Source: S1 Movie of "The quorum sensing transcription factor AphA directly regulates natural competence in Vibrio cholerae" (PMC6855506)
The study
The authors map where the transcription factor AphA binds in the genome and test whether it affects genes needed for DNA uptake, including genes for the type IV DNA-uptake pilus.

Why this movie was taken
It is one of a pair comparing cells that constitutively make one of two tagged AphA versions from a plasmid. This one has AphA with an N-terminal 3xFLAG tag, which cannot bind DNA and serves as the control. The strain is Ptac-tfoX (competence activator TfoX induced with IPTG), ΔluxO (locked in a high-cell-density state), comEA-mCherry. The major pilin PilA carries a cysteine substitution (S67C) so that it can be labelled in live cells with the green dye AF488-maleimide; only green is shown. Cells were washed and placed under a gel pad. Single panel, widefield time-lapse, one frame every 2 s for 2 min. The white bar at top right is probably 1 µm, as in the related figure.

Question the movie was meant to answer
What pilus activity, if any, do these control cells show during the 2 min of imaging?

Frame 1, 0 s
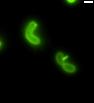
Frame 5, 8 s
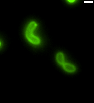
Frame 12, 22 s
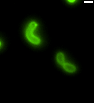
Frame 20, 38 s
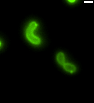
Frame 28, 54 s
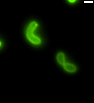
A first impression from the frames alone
One short pilus measurably drains and refills the labelled PilA pool of the whole cell within seconds. Seen: as the upper cell loses its roughly 0.7 µm fibre (0-4 s), its outline brightens by about 15% relative to its neighbour by 6 s. As the lower cell extends a fibre about 0.3 µm beyond its edge (30-36 s), its outline dims by about 9%, and it recovers by 40 s (values from the notes). Bleaching cannot explain a gain or a reversible loss. Inference: labelled pilins exchange between fibre and membrane almost cell-wide in a few seconds. If signal is conserved, the usable labelled pool equals only a few micrometres of fibre, so pool size could help limit pilus length or the number of simultaneous pili. Recycling of pilins is known; the size and speed of the whole-cell drain are the interesting part.

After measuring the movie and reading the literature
Growing a pilus visibly dims its own cell
In all five sharp pilus events seen in two short movies, the dyed envelope of the cholera cell carrying the pilus was dimmer by about 5-28% near the pilus, and recovered as or soon after the pilus went away, but only three of the five are clearly limited to that cell.

The dye in this movie marks the subunits of the DNA-uptake pilus, both in the fibre and in the envelope. The first reader claimed that one short pilus drains the envelope of the whole cell and that retraction refills it. The drain is real; 'whole cell' and 'pool limits length' are not established.

First, what could not be tested: there is no z-stack, no local bleaching and no mutant control, and the one budget test failed. In the cleanest event the fibre gained 1.6 times what the body lost.

Across two movies I counted five sharp pilus events in four cells. All five show a dimmer envelope away from the fibre; three are clearly confined to the pilus-bearing cell, and two of those also have frames before and after. The best is the lower cell of the main movie: envelope 0.5-1.1 µm from the base falls to 0.90-0.91 of baseline and is back by frame 21, just after the fibre goes. Noise is 1-2%, and fibre and body signals oppose each other (r = -0.95). Its touching sister and the left cell do not dim with it and left-cell sharpness is flat. The upper cell's 15% rise reproduces but lacks a pre-event baseline, has unsteady controls and a second bright spot at frame 3.

In the companion movie one cell is about a quarter dimmer near its pilus while its neighbour is steady; later that neighbour dims by about 17% while the first is steady. The third event overlaps with dimming of both neighbours, so focus probably contributes.

Several measurements go against a simple reading. In the companion movie the dimming outlasts or precedes the sharp fibre by a few frames, the far pole of the long cell does not dim, one cell fluctuates about 5% without a visible pilus, and a small object beside one event loses contrast. In the main movie the left cell loses about 10% with no sharp fibre. Blurred haze beside these cells suggests pili out of focus, which is inferred.

The likeliest cause is ordinary pilin exchange between membrane and fibre. A pool limit on length is not supported: lowering PilA in this system leaves pilus length unchanged.

The source paper's text and Fig 5 count piliated cells and do not mention dimming; its time labels disagree with 2 s per frame, so rates are uncertain. The nearest paper opened already uses body fluorescence as the unassembled pool and retracts pili first. What is left is a frame-by-frame trace in five events, a new case of a known process.

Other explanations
(1) Focus change. Against: in S1 f16-20 neighbours and left-cell sharpness are flat. For: in S2 f31-33 the upper-right cell dims to 0.963-0.977 and the small lower cell to 0.898, so it likely contributes to the third S2 event. Also, contrast of the rod beside the S2 upper-right cell drops to 0.82-0.89 at f9-16, during that cell's event (sd 0.022); haze added over the rod would do this, as its mean intensity mostly rises slightly (1.01-1.07), but local defocus is not excluded. Unlikely for the clean S1 event, possible part of others.
(2) Lamp flicker or display scaling: would affect all cells; not seen in the 3 cell-specific events. Very unlikely.
(3) Bleaching: slow (fits 0.0007-0.0018 per s over most regions) and irreversible. Very unlikely.
(4) The pilus tilts or lifts its own cell: could dim one cell only; not tested without z-stacks. About 10% as main cause.
(5) Extra pilus out of focus: likely addition (about 70%) for the S1 left cell and the S2 timing lags; haze appears beside those cells. Same mechanism, hidden fibre.

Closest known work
NEAREST, PMC9815625 (opened): V. cholerae MSHA pili, same dye. States that the dye passes the outer membrane and labels inner-membrane pilins, that body fluorescence is a proxy for unassembled pilins, and that pili were retracted first so that extended pili would not obscure comparison; discusses exhaustion of the pilin pool. Same principle; differs in being a static population measure on another pilus. What is left as new: a per-event, frame-by-frame trace for the DNA-uptake pilus, in 5 events.
PMC13249403 (opened): same PilA-S67C system; PilA under-expression does not change pilus length and raises event frequency; it cites a P. aeruginosa preprint (PMC13060384, not available) suggesting the opposite there. Speaks against the pool-limit inference.
PMC6821130 (opened): PilT recycles pilins into the inner membrane.
PMC12019362, PMC12607857 (opened): in Caulobacter, retraction of labelled pili makes the cell body fluorescent; the latter also invokes a shared pilin pool.
PMC7096442, PMC6581867, PMC6762196, PMC13463995 (opened, searched by keyword): no per-event body dimming found.
The two older labelling papers I tried (PMC5805138, PMC6067999) were not in the collection and may already show the dimming.

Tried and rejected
Whole-cell masks that include the fibre hid the S1 effect ('lo' and 'up'), so outline bands by distance were used. Strict conservation: tested, not met. Left cell as normaliser for the first event: rejected, it dims itself at 0-16 s. Left-flank reading of the upper cell (1.13 at f3): rejected, contaminated by the new spot. S2 rod as lamp control: too noisy (sd 0.037) and under haze. Distance gradient: seen in S2 but confounded, left open. Pool-size estimate in micrometres of fibre: not made, because the non-PilA share of the body signal is unknown.

